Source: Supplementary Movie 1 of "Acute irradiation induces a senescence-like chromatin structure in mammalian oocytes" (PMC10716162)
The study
The authors label repetitive satellite DNA in mouse oocytes, use live confocal and superresolution imaging to study how it is organised in the nucleus, and compare young, gamma-irradiated and aged oocytes.

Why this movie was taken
It is part of the basic description of oocytes in the NSN (non-surrounded nucleolus) configuration, apparently without irradiation. The oocyte is at the germinal vesicle stage (large intact nucleus), from C57BL/6 x DBA/2J F1 mice; milrinone in the medium prevents meiosis from resuming. Injected mRNAs encode a fluorescent TALE that binds major satellite DNA (green) and histone H2B-RFP (red, chromatin throughout the nucleus); overlap looks yellow or orange. Chromocenters are clusters of major satellite DNA. Single panel, confocal, 40x objective; z-stacks with 2 µm steps, probably shown as projections. The printed clock runs from 0 to 120 min over 25 frames, about 5 min apart; the supplement says tracking lasted 5 h. Scale bar 5 µm. The white arrow was added by the authors.

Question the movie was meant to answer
How do the labelled chromocenters behave over time in the nucleus of a living NSN oocyte, in position, number and relation to one another?

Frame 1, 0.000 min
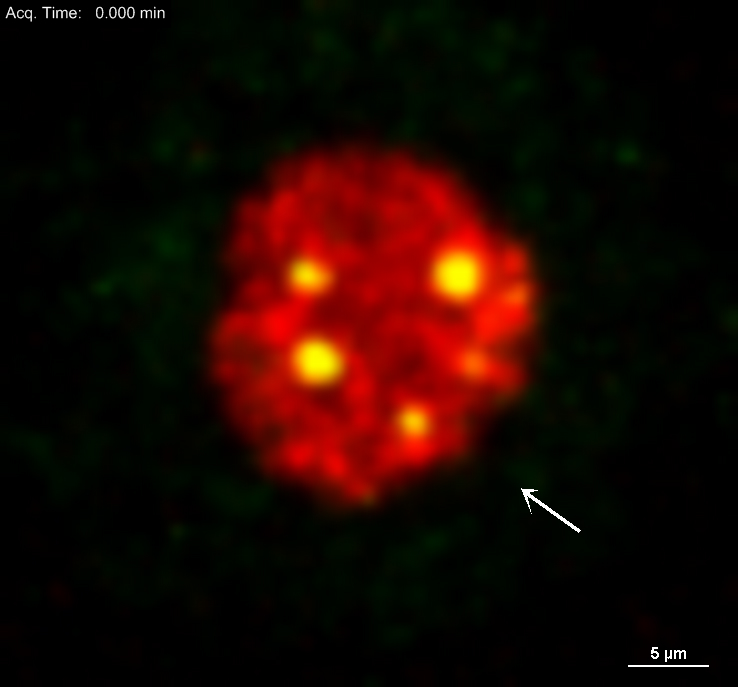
This is the nucleus (germinal vesicle) of a fully intact mouse oocyte, arrested in meiotic prophase I and held there by milrinone, which keeps cAMP high and so prevents CDK1 activation. Its 20 bivalents are decondensed. Each mouse chromosome carries major satellite repeats beside its centromere, and these heterochromatic blocks associate across chromosomes into chromocenters. In other work, NSN oocytes are typically still transcribing, before chromatin compacts around the nucleolus and transcription falls silent. The experiment asks whether chromocenters stay fixed or move, meet, fuse or split.

Here the chromatin is in an open state: H2B-RFP spreads as an uneven mesh through a nucleus roughly 20 µm across, with no bright ring around a nucleolus, as expected for NSN. The TALE marks four distinct chromocenters, two large ones nearly 3 µm wide and two smaller, plus fainter foci near the nuclear edge. With far fewer clear foci than bivalents, the larger chromocenters probably each pool satellite DNA from several chromosomes, though a projection could also overlay foci at different depths. The chromocenters are well separated and mostly rounded; the smaller one of the close pair is slightly elongated, perhaps from two adjoining satellite blocks. One still frame cannot show whether they are tethered or mobile.

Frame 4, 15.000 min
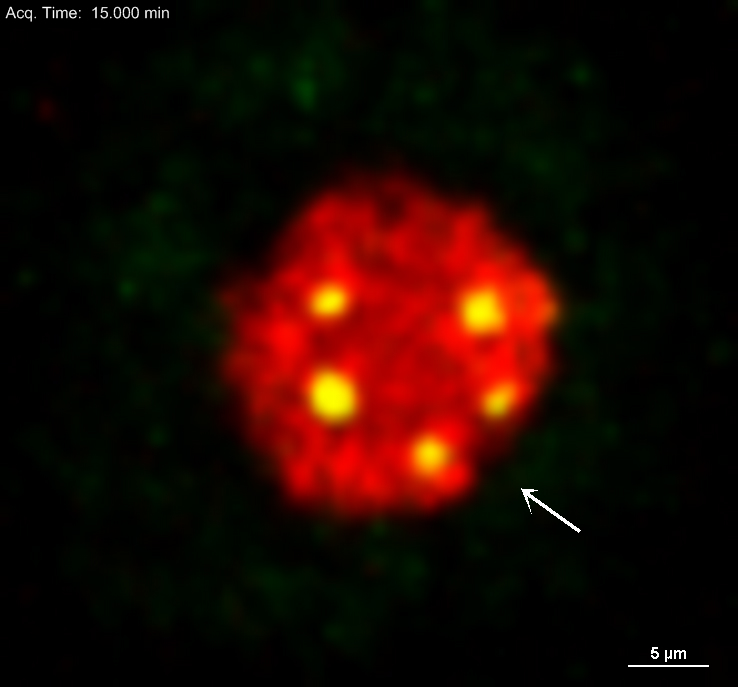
The chromocenters jostle against one another without joining. The nucleus drifts about 2 µm, carrying them along, but their spacing also changes. The lower small chromocenter and its dimmer neighbour near the nuclear edge close from about 5 µm to 3 µm (centre to centre) by 10 min, nearly touching, then part again to over 5 µm by 15 min. This is an encounter without fusion, near the authors' arrow. The pair on the opposite side separates, then partly returns. The chromocenters are therefore not rigidly fixed, though their overall arrangement persists.

The nuclear boundary bends inward beside the approaching pair at 10 min and is somewhat rounder at 15 min, so envelope deformation may push them together. In other work on growing mouse oocytes, NSN ones included, cytoplasmic stirring driven mainly by actin and myosin kicks the nucleus, and envelope invaginations displace bodies inside it (PMC9424315); chromatin's own motion could also contribute.

The fifth focus was already faintly present at the start. Its stronger TALE signal probably reflects a changed depth relative to the widely spaced z-planes as the nucleus shifts or turns, rather than splitting or newly gathered satellite DNA.

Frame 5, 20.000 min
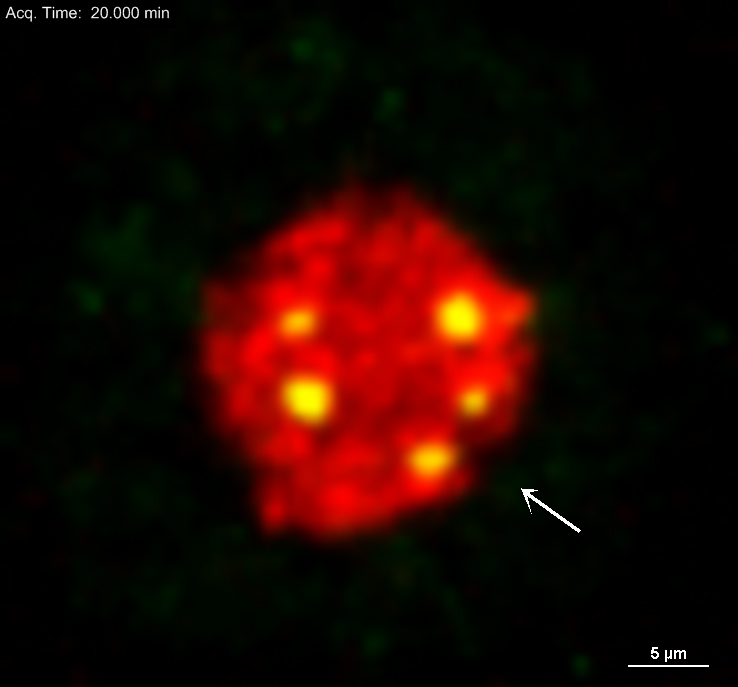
The nucleus is being pushed and reshaped, and its chromocenters follow unequally. Three of them, both large ones and the dim one near the edge, shift together by about 1.5 µm, and the two large ones stay roughly 10.7 µm apart, so much of this movement is whole-nucleus drift. The lower small chromocenter barely moves, so its dim neighbour closes on it again, from about 5.3 to 4.5 µm. The opposite pair also narrows, from about 6 to 5 µm, because its small member travels farther, over 2 µm. All five remain separate.

The nuclear outline becomes angular, with a protruding lower corner, and the margin facing the gap between the lagging chromocenter and its neighbour caves in by about 1 µm, slightly deeper than at 10 min. That margin has otherwise moved little, so the lagging chromocenter may be following local envelope deformation, perhaps through a peripheral attachment; rotation could give a similar pattern in projection. Cytoskeletal forces from the cytoplasm are a plausible driver, but are not labelled here.

The lagging chromocenter looks elongated, which could reflect stretching, adjoining satellite blocks or movement during the z-stack; it has not split.

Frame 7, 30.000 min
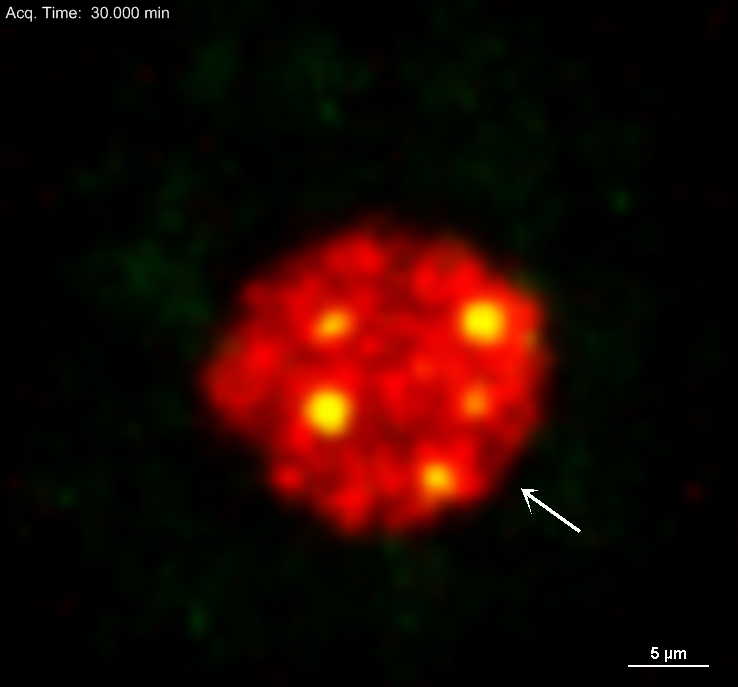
The chromocenters meet again and part again without fusing, as the nucleus keeps changing shape. The lower small chromocenter and its dim neighbour close from about 4.5 to 3.8 µm by 25 min, then separate to 5.3 µm by 30 min. The nearby margin is still indented at 25 min and rounds out by 30 min, but it had been nearly twice as deeply indented at 20 min, when the pair was farther apart. Closest approach therefore does not coincide with the deepest indentation; a delayed push remains possible, but this cycle gives envelope deformation only weak support.

The opposite pair does the reverse, stretching from about 4.8 to 6.6 µm and returning to 5.3 µm, in step with the nucleus lengthening and then shortening along that axis. The two large chromocenters vary by less than 1 µm. Uniform squeezing therefore cannot explain all the motion; local forces or some rotation probably add to it.

The lower chromocenter is round by 25 min, so its elongation was transient. The dim focus fades further, more likely through changing depth than loss of satellite DNA.

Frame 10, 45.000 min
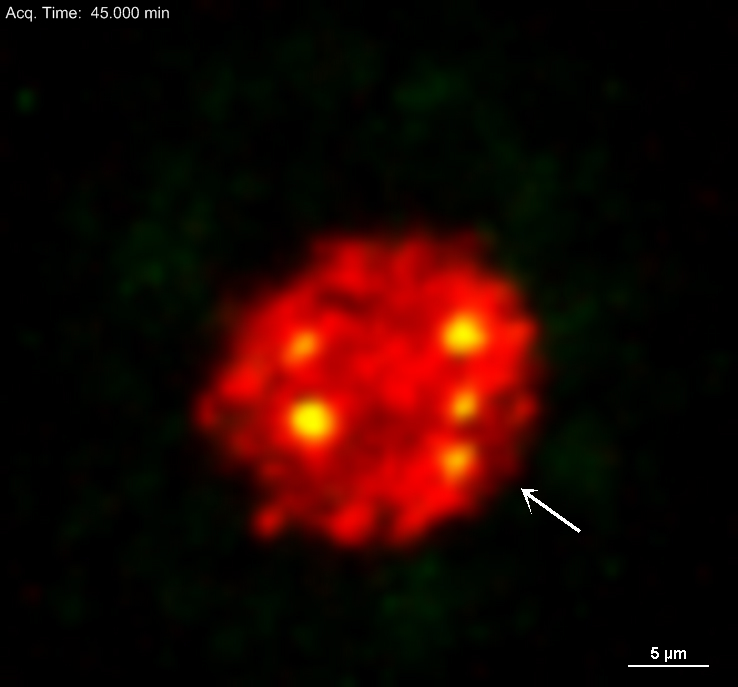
The two chromocenters near the arrow approach a third time and again stay separate, and this time one of them does most of the moving. Their spacing goes from about 5.2 µm at 30 min to 4.6, back to 5.3, then drops to 3.5 µm at 45 min. In the last 5 min the lower chromocenter travels over 2 µm toward its neighbour, while that neighbour and the opposite pair hardly shift, so whole-nucleus drift cannot account for it.

This approach needs no envelope indentation: the margin beside the pair is only shallowly uneven, by about 0.4 µm, both at 40 min, when they are apart, and at 45 min, when they are close. Intranuclear chromatin movement, partial rotation or a delayed response to earlier deformation are all possible.

The dim neighbour's TALE signal recovers, supporting changing depth over satellite loss. The large chromocenter beyond it lengthens at 40 min and rounds again without splitting. Five foci persist, so proximity alone has not produced fusion.

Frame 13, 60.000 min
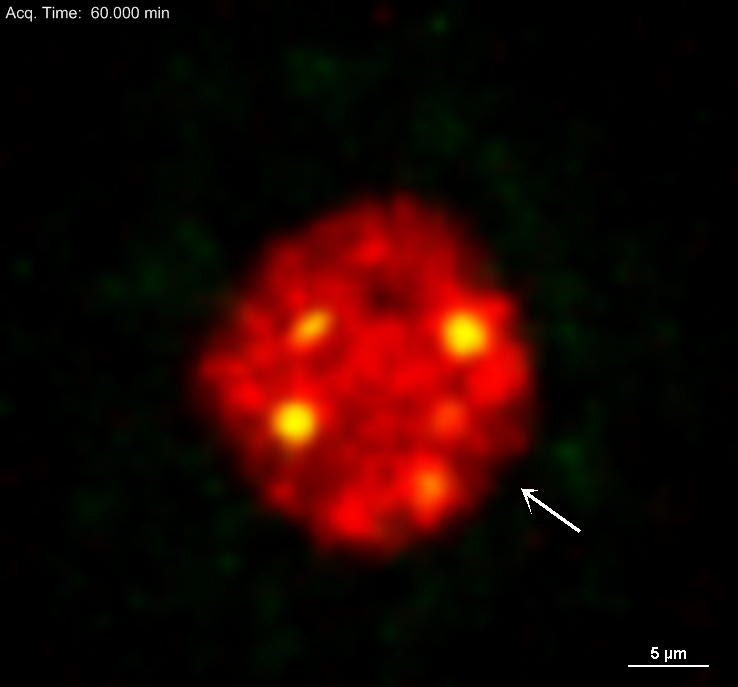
The two chromocenters near the arrow make a fourth approach, their closest so far, and again come apart. Their spacing opens from 3.5 to about 4.8 µm, falls to about 2.5 µm at 55 min, then reaches 4.4 µm at 60 min. This time the dim one does the travelling, nearly 3 µm in 5 min, while its partner shifts only about 0.5 µm. Either partner can therefore move locally, which argues against only one being mobile.

The margin directly beside the pair is most indented at 50 and 60 min, when they are apart, and nearly flat at 55 min, when they are closest; only a notch farther along the edge appears then. Inward bending of the envelope therefore does not explain this approach simply. The nucleus also lengthens along one axis by nearly 3 µm, but the opposite pair, aligned with that axis, had already spread from 4.7 to 5.9 µm by 50 min, before the lengthening, and hardly changes afterwards. Local chromatin movement or partial rotation is a better guess for both.

TALE signal weakens in both encounter partners while the large chromocenters stay bright, favouring a depth change over bleaching or satellite loss. Five foci remain traceable, the dim one barely.

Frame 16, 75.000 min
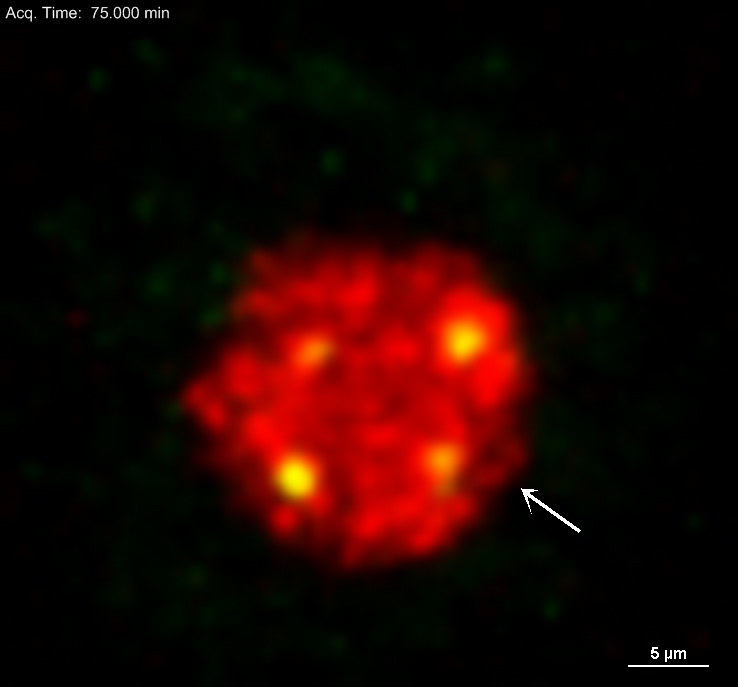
The two chromocenters near the arrow meet for a fifth time, and now they stay close through three frames. Their spacing drops from 4.4 to about 1.6 µm by 65 min, is about 2 µm at 70 min, and about 1.7 µm at 75 min. This is their first contact or near-contact to last several frames. Two lobes remain visible, so it looks more like association than completed fusion. The fainter lobe shifts from the far side of its partner to the edge-facing side and then below it; the two may be pivoting around each other, although their identities are uncertain at this range and overlap in depth could exaggerate the contact. Satellite-bound proteins could help hold them together, but none is labelled.

The opposite pair spreads steadily from about 6 to 7.9 µm. Its large member travels about 3.4 µm, some 1.4 µm of it shared with the drifting nucleus, while its small member moves little more than the nucleus does. The nucleus meanwhile shortens along that axis by nearly 2 µm, so nuclear stretching cannot be spreading the pair, and local motion or partial rotation is favoured.

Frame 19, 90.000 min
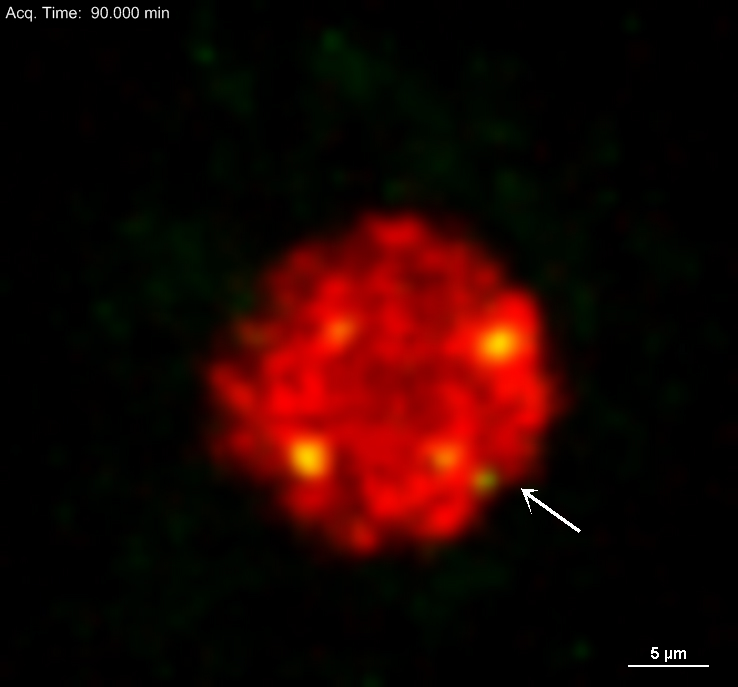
The association near the arrow proves reversible. The two satellite lobes stay about 1.7 µm apart at 80 min and cannot be resolved at 85 min, when one elongated focus remains. By 90 min two foci lie about 2.7 µm apart, so close contact lasted only about 20 to 25 min. The 85 min focus lies near the midpoint of the later two, as expected if both were superimposed and then parted, but its TALE signal is no stronger, so one partner may instead have left the imaged depth or dimmed between z-planes. Either way, stable fusion is not supported.

The edge-facing focus lies where H2B signal is weak, at the nuclear margin; a peripheral attachment could have drawn it away, though its identity is uncertain after the overlap.

The nucleus drifts about 1.5 µm, while the opposite pair stays spread (7.4 to 8 µm). The two large chromocenters are now nearly 14 µm apart, against 10.7 at 20 min, so the arrangement is being slowly reshaped, or turned in projection.

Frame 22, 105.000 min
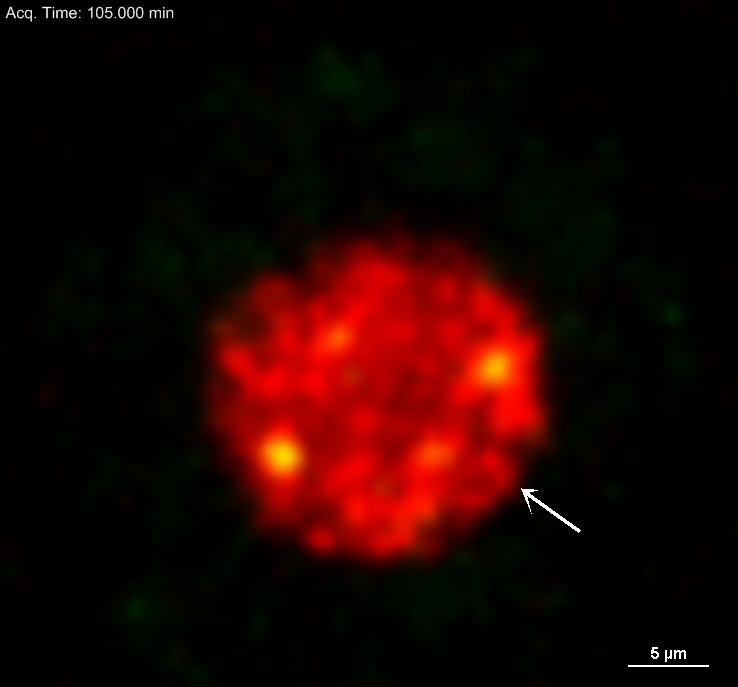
The two satellite clusters near the arrow stay apart without drifting freely away. One seems to swing around the other at a nearly constant 2.8 to 3.0 µm through 100 min, then lies about 3.8 µm off and very faint at 105 min. Most of the swing falls in the first 5 min, when the outer focus relocates about 3 µm while its partner barely shifts. If this is the same focus, it has gone from the nuclear margin into H2B-labelled chromatin, which weakens my earlier idea of a peripheral attachment; otherwise one focus left the imaged depth as another entered.

The opposite pair has stopped spreading, holding near 8.1 µm, and the two large chromocenters level off around 14 µm. The line joining the large ones tilts by about 8°, yet that between the other two persistent foci hardly turns, so rigid in-plane rotation is not enough. Local chromatin movement or tilting in depth probably contributes while the envelope keeps forming and losing indentations. No durable fusion has followed.

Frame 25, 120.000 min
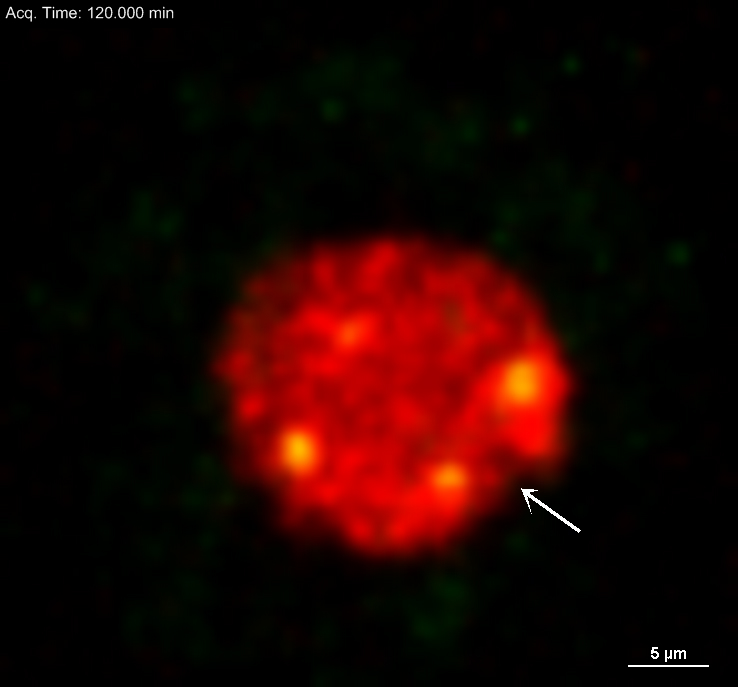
Only one satellite cluster now remains resolved near the arrow, and it moves against the rest of the nucleus. By 110 min its faint partner has disappeared, after fading progressively, and the remaining focus lies near the midpoint of the two. It then shifts about 1.2 µm outward by 115 min, next to a deep cleft in the nuclear margin. At 120 min the other three chromocenters drift together by about 2 µm while this one shifts under 1 µm, as at 20 min. Local deformation or tethering could explain this; neither the lamina nor the cytoskeleton is labelled.

The focus ends compact and brighter in TALE signal, as fusion would predict. However, its TALE signal was no brighter at 110 min, when the partner vanished, and the partner's fade to about a third of its 90 min signal by 105 min fits a change of depth at least as well. The unresolved state at 85 min also proved reversible, so fusion is possible but unproven.

The opposite pair holds near 8 µm and the large chromocenters near 14 µm. Over two hours, one pair of chromocenters met and parted repeatedly while chromatin stayed open, with no sign of meiotic condensation.

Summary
In this milrinone-arrested oocyte, the H2B-labelled chromatin stays open, and TALE-marked major satellite DNA gathers into a few chromocenters that move within a drifting, deforming nucleus. At the start, four distinct foci and a dimmer fifth are separate. Near the arrow, two smaller chromocenters approach and part at about 10, 25, 45 and 55 min, either one sometimes doing most of the travelling. From 65 to 80 min they stay within about 1.6 to 2 µm, and at 85 min they cannot be resolved. Two foci are seen again at 90 min, and only one from 110 to 120 min. Meanwhile the two large chromocenters spread from about 10 to 14 µm, and the opposite pair, after fluctuating between about 5 and 7 µm, settles near 8 µm. Whole-nucleus drift explains part of this motion. Envelope indentation accompanies some approaches but not others, so local chromatin movement and turning in depth probably add to it. Neither meiotic condensation nor a chromatin ring around the nucleolus develops.

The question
The movie answers partly. Chromocenters are mobile relative to one another: spacings change between 0, 60 and 120 min, and partners move unequally at 20, 45 and 55 min. They also associate reversibly, in the close contact of 65 to 80 min and the reappearance of two foci at 90 min. Resolved foci fall from five to four by the end. The authors' caption reads the arrowed interactions as fusions, and the brighter single focus at 120 min would fit. But the partner faded progressively from 90 to 105 min, the remaining focus was no brighter when it vanished, and the 85 min merger had already proved reversible. A change of depth is the main alternative, unless the projection spans the whole nucleus. I saw no clear splitting of a single chromocenter. Number and lasting fusion therefore remain unresolved, in one nucleus followed for two hours.

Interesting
1. The nuclear margin near the arrow indents repeatedly (for example at 10, 20, 50 and 60 min, and deeply by 115 min), without matching the pair's approaches: it was indented at 10 min but nearly flat at 55 min. This could mean a locally soft envelope or a persistent cytoskeletal contact. Recurrence is fairly certain, its cause and any rhythm are not. Label lamin and actin, image every few seconds, and disrupt actin or microtubules separately.

2. At 90 min a TALE focus sits at the margin where H2B is weak. It could be peripheral satellite DNA or a cytoplasmic TALE aggregate, since fainter puncta lie outside the nucleus; movement between channel exposures could also separate the signals. Confidence is low. Add an envelope marker and a second centromere label.

3. Even the large chromocenters look dimmer in TALE signal at 90 and 120 min than at 60 min, while H2B signal holds steady. TALE bleaching or a depth shift is likeliest, with altered TALE binding or satellite compaction less so. The dimming is clear, its cause uncertain. Compare integrated three-dimensional intensity at different exposure rates, and use FRAP to measure TALE exchange.

